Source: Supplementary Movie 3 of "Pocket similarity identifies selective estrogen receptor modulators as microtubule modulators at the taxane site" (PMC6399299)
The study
The authors compare the shapes of drug-binding pockets by computer to pick known drugs that might bind the taxane (paclitaxel) site of beta-tubulin. They then test selected selective estrogen receptor modulators (SERMs) on purified tubulin and on cultured human cells.

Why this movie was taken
It is one of a set following hTERT-RPE1 cells (non-cancer human epithelial line) in different compounds or in DMSO vehicle. Here the cells are in 50 µM LAS, a SERM (probably lasofoxifene; the text gives only the abbreviation). Compound and YOYO-3 dye were added 20-30 min before the first image. Red is YOYO-3, used to count dead cells. A green fluorescence channel was also recorded; the text does not say what the green label is. Single field, 10x objective, IncuCyte imager at 37 °C. The printed clock runs from day 0, 0:00 to day 2, 4:00 (52 h) in 14 frames, about 4 h apart if evenly spaced. Scale bar 300 µm; field 1.70 x 1.27 mm.

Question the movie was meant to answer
Do cell number and YOYO-3 staining change over about two days in this compound, and if so, when?

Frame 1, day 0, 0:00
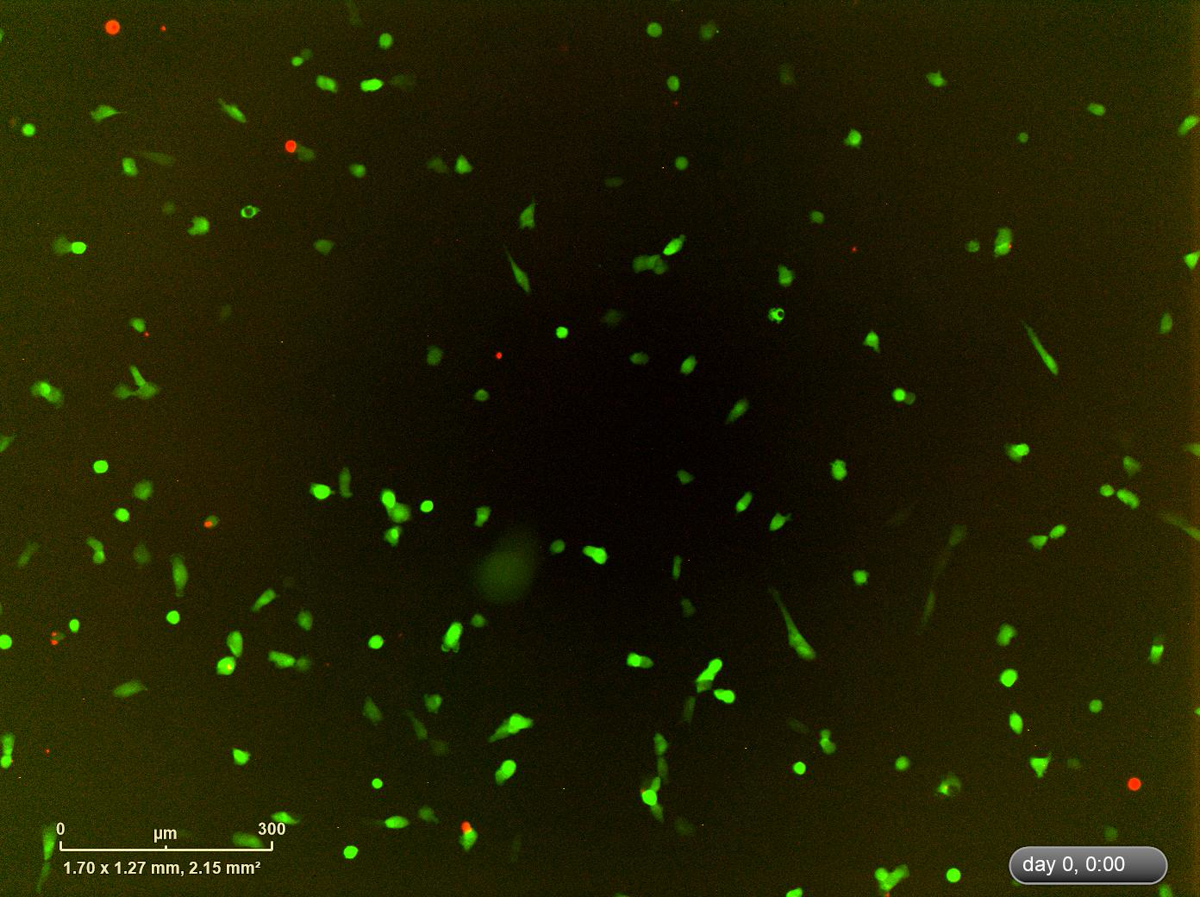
These RPE1 cells are, for the most part, alive with intact membranes about half an hour into 50 µM LAS, because YOYO-3 marks only a few whole, round bodies and some small specks among well over a hundred labelled cells. YOYO-3 cannot cross a sound plasma membrane, so it lights up DNA only once a cell has become leaky. The other label, whose identity is not given, fills whole cell bodies and serves here to show cell number and shape.

RPE1 cells normally spread flat on their substrate, crawl, and divide about once a day, using microtubules for shape, transport and the mitotic spindle. A drug at tubulin's taxane site would be expected to stall cells in mitosis, with death following over many hours. At 50 µM, far above typical receptor-binding doses, a lipophilic SERM could instead damage membranes or lysosomes, probably sooner. Timing should help separate these routes.

The cells have probably pulled in as an early response to the compound. Roughly half are compact or round, against under a tenth in the matched DMSO movie, where most cells are already spread or elongated at this time. Mitosis could not round so many cells in half an hour. Raloxifene-treated cells are also more compact than DMSO cells, though less so. No image was taken before LAS was added, so a difference between wells in handling or attachment remains possible.

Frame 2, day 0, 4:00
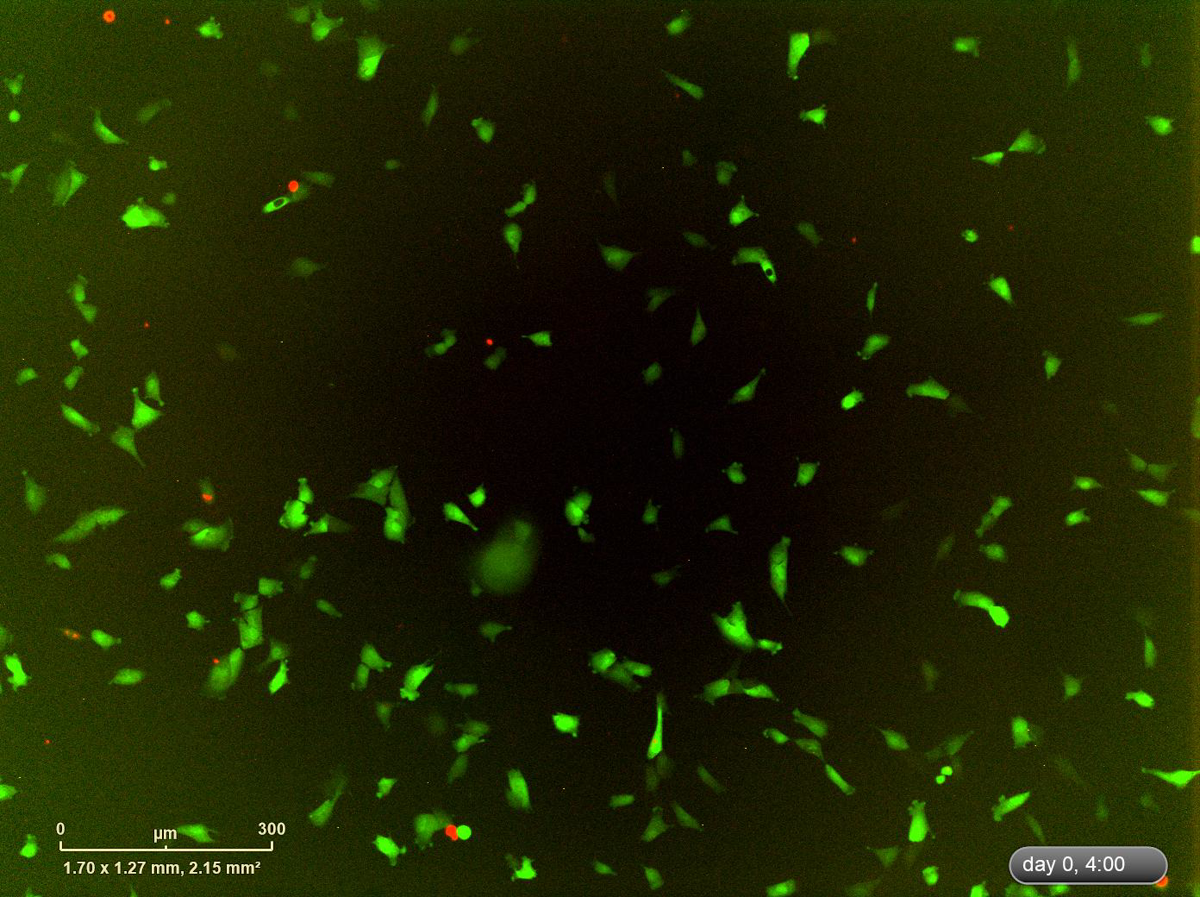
The cells are re-spreading rather than dying. Nearly all the compact, round bodies of the first image have given way to flatter, angular cells with corners, short tails and small knobby protrusions; compact cells fall from about half to about an eighth, and the typical footprint grows by roughly a third. Spreading needs integrin adhesion, actin-driven protrusion and ATP, so most cells still have working membranes and energy supply after four hours in LAS. Because DMSO cells were already spread at the start, this looks like recovery from a brief, compound-linked retraction more than first attachment after plating.

YOYO-3 still marks only a few bodies and specks, and cell number has not clearly changed, which argues against rapid membrane rupture at this dose. Rapid killing would show here: in the movie of compound 5C6 at the same dose, most cells are YOYO-3-positive by this time. Slower lysosomal or membrane stress is not excluded. The few remaining round cells give no sign of a mitotic block, but in a roughly day-long cycle only a minority would have reached mitosis by now. Recovery is incomplete, since LAS cells stay stubbier than DMSO cells of the same age.

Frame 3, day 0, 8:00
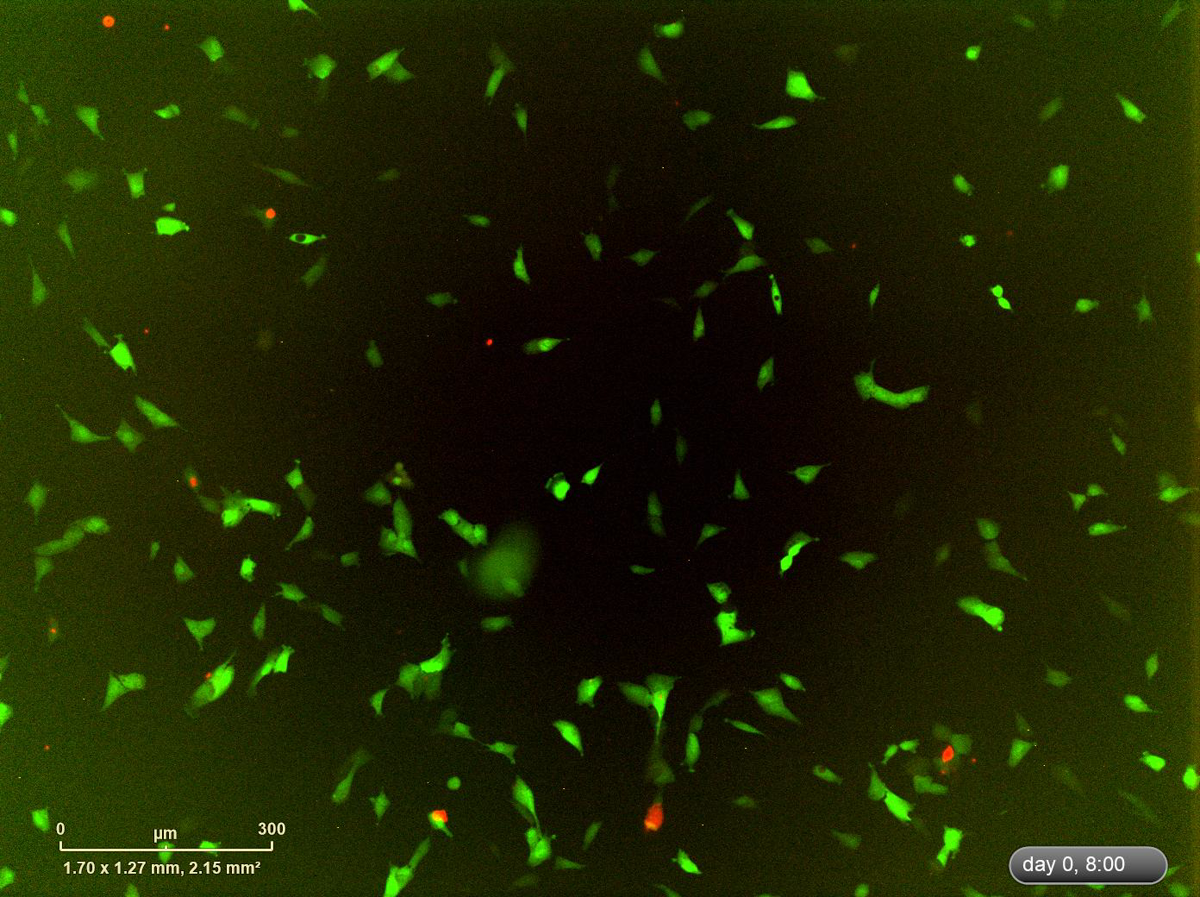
The surviving cells are still crawling and polarising, so actin, adhesion and energy supply are working in most of them eight hours into LAS. Many blunt, knobby outlines have become tapered spindles or triangles with trailing tails, and cells have rearranged by tens of micrometres, with groups breaking up and re-forming. Recovery from the early compact state thus continues, although LAS cells remain shorter than DMSO cells, about half of which are strongly elongated by now against a third here. Directional crawling also suggests that microtubules are not grossly disabled, though taxane-site ligands can leave cells motile while spoiling the spindle.

A few cells are now dying: at least two large, irregular YOYO-3-positive bodies have appeared among living neighbours near the lower edge, so those cells' membranes have failed. The losses are too few and scattered to distinguish drug toxicity from background death. Total number has not clearly changed, and round cells remain rare, so no mitotic block is evident. A few tight, bright pairs could be new daughters or merely touching cells.

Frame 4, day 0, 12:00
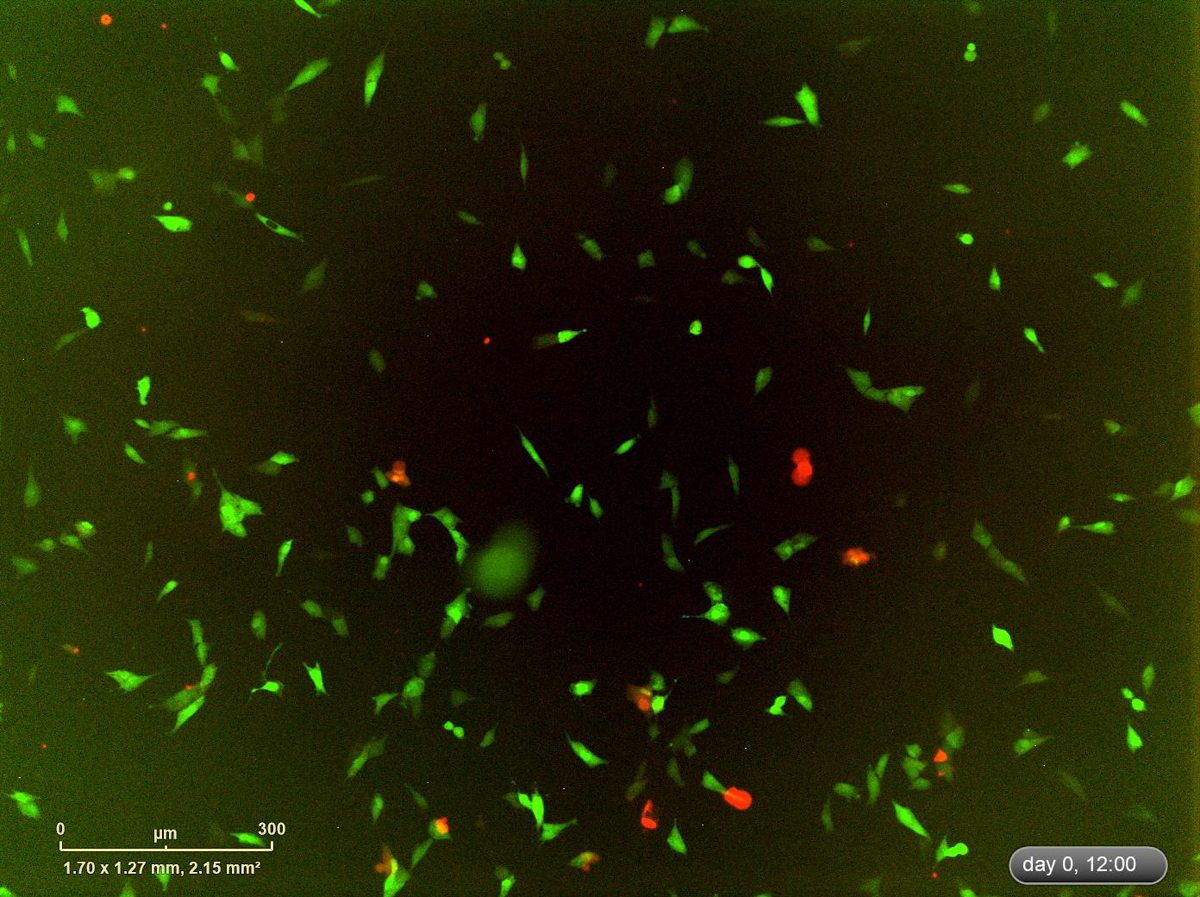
LAS-treated cells are now losing membrane integrity more often, although most still crawl and spread. YOYO-3-positive bodies have about doubled since eight hours, with the new ones scattered through the central and lower field. DMSO cells show no such rise over the same hours, so it is probably due to LAS.

Some cells appear to swell as they fail. One new body consists of two smooth, rounded lobes, together about 50 µm long, and stains throughout; another is a lobed, blebbed-looking cluster that was almost dye-free at eight hours. YOYO-3 filling such lobes, well beyond a nucleus, fits ballooning of a leaky membrane, as in necrotic death from water uptake in other cells (PMC3720895), better than apoptotic shrinkage. Dye bound to cytoplasmic RNA could add to the stained area.

The two-lobed body and a ragged one lie where flat, spread cells sat four hours ago. If these are the same cells, they died without a mitotic arrest longer than the imaging interval, which suggests a route outside mitosis, perhaps lysosomal or membrane stress. A brief mitosis between frames could still have been missed.

Some cells may be dividing: a single compact cell near the top edge has become two touching round bodies, and other tight pairs resemble fresh daughters, though apoptotic fragmentation could look similar. Living number is roughly unchanged, and round cells are not accumulating.

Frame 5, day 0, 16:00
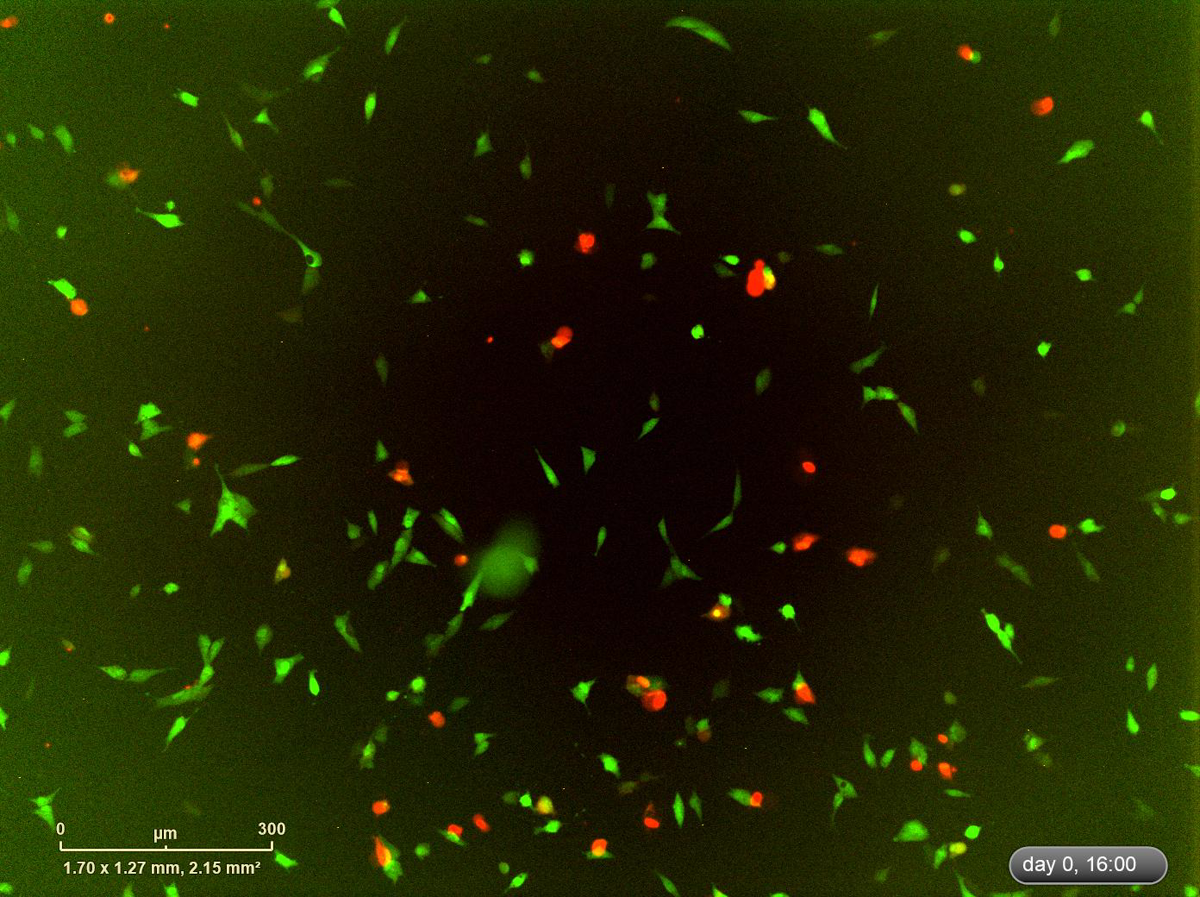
LAS-treated cells are now dying at a clearly faster rate: YOYO-3-positive bodies have roughly doubled since twelve hours and are spread across the whole field. Most new ones that stand apart lie where flat or elongated cells sat four hours ago, for example in the upper centre and right of centre. This strengthens the case for death out of interphase, since a long mitotic arrest would leave round cells first. Round cells still form a small minority, though one near the centre has stayed round in both frames and could be arrested.

Swelling is now common among fresh deaths: their stained area is typically several times that of earlier ones, and a smooth, lobed body in the upper centre is about 50 µm long. The two-lobed body of twelve hours has meanwhile collapsed to a small, bright oval, probably the nucleus left after its balloons emptied or burst. Some cells show both labels, one with YOYO-3 concentrated centrally and its cell-body label faded, as expected when dye reaches the nucleus while cytoplasm leaks out. One member of the round pair near the top is now YOYO-3-positive while its partner is not; if they are daughters, division did not protect them.

Many survivors remain tapered and motile, so sensitivity varies between cells. The delayed rise suggests accumulating stress, probably lysosomal or mitochondrial, rather than immediate lysis.

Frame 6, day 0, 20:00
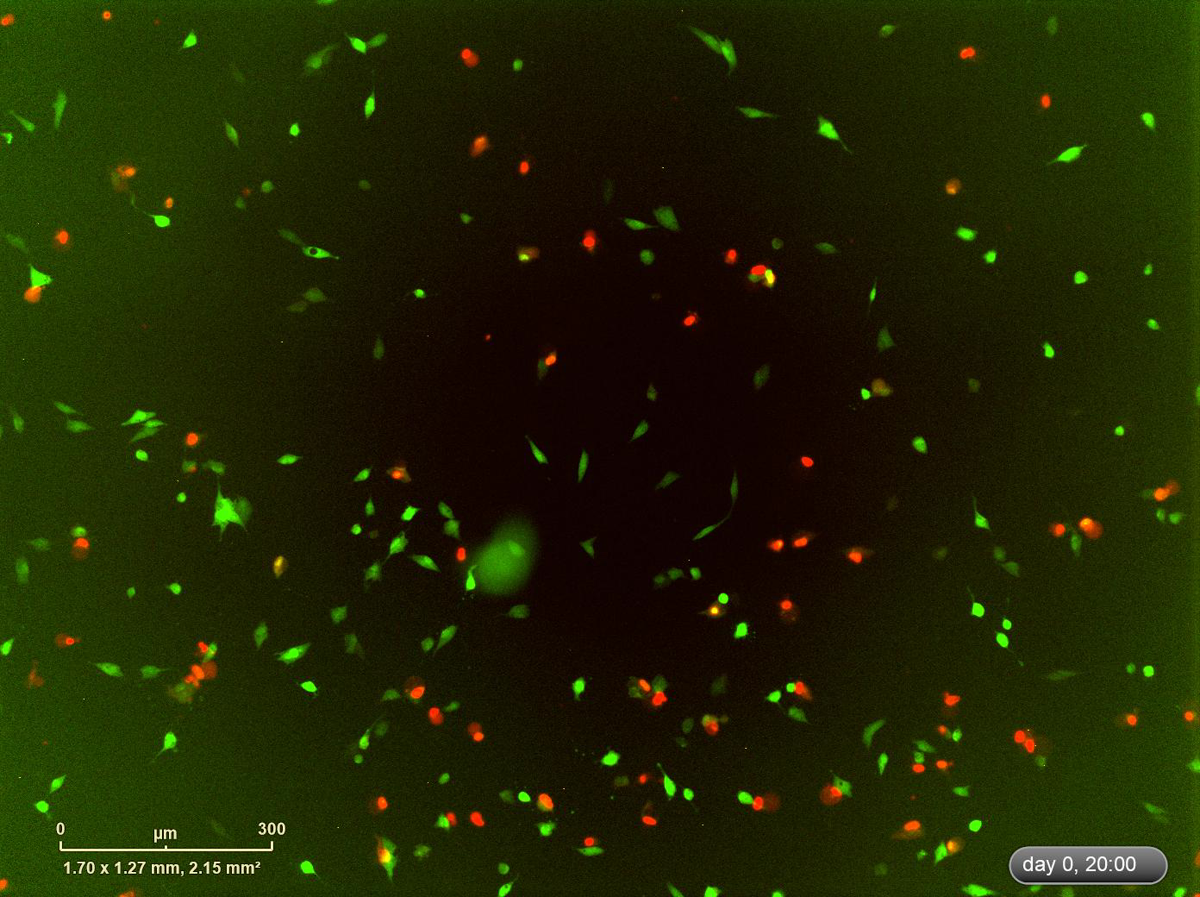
LAS-treated cells are now retracting as well as dying, so damage is spreading through the survivors. Many tapered cells have become small, bright, rounded bodies, some ringed by tiny fragments, while YOYO-3-positive cells have increased by roughly a third to a half.

Three cells near the centre suggest one order of events: the persistently round one, a compact one and a short-tailed one were all dye-free at sixteen hours, and YOYO-3-positive bodies now lie at or near their positions. Retraction can thus precede membrane failure by hours. It is not the only course, because several other new deaths still lie where spread or elongated cells sat four hours ago, and four-hour sampling could miss a short rounded stage.

Dying cells also balloon: near the lower edge, bright, compact nuclei now sit beside dimmer, round YOYO-3-positive discs, probably swollen membrane blisters holding leaked nucleic acid. Several older corpses have tightened from broad smears to small ovals, consistent with dye-bound nuclei left after their cytoplasm is lost. Both members of the round pair near the top are now YOYO-3-positive ovals, which supports two daughter cells that died soon after division.

Mitotic arrest could contribute as cells approach one cycle time, but the mix of retraction, swelling and spread shapes favours dying interphase cells; only a chromatin marker could settle this. Some central cells remain elongated.

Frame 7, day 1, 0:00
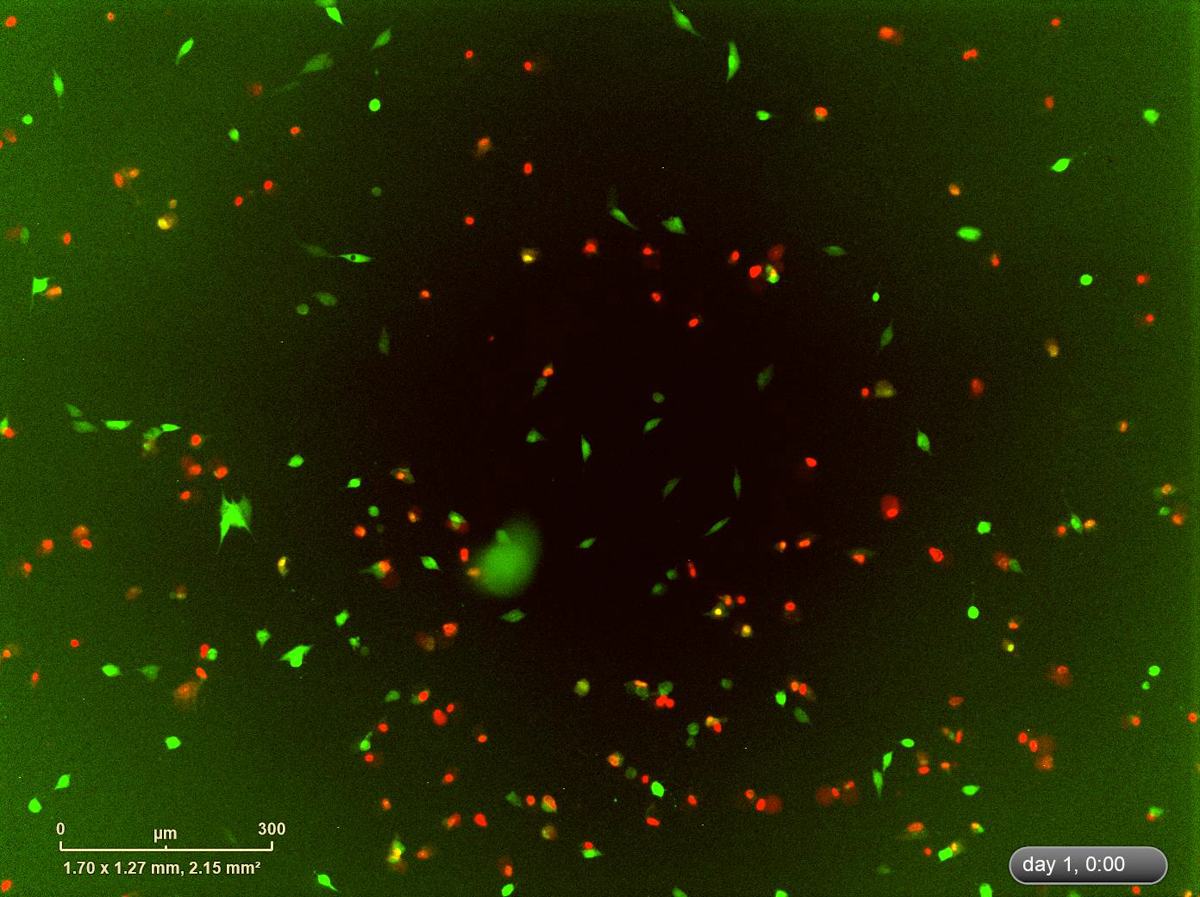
LAS-treated cells are now losing membrane integrity in large numbers: YOYO-3-positive bodies have doubled in four hours, the steepest rise so far, to about 130, and now outnumber the roughly 80 dye-free cells. The pool of damaged cells is probably passing a shared limit, as delayed lysosomal or mitochondrial failure could produce.

Many compact, retracted cells from twenty hours have become YOYO-3-positive in place, including several along the right side, which strengthens the order of retraction first and leak hours later. Other cells near the left edge and right of centre were still flat or elongated at twenty hours and are now positive, so retraction can be brief or skipped; among new deaths that stand apart, the two starting shapes are about equally common. This mixture fits interphase death better than one long mitotic arrest, though dye cannot report cell-cycle stage. Many corpses along the lower field pair a compact, bright nucleus with a dimmer round balloon up to about 30 µm wide, so swelling of leaky cells is widespread.

Survivors are also weakening: some tailed cells have pulled in to compact bodies. A few central spindles and the large, spiky cell at left persist. After about one normal cycle the living population has shrunk, whereas the DMSO cells have roughly doubled.

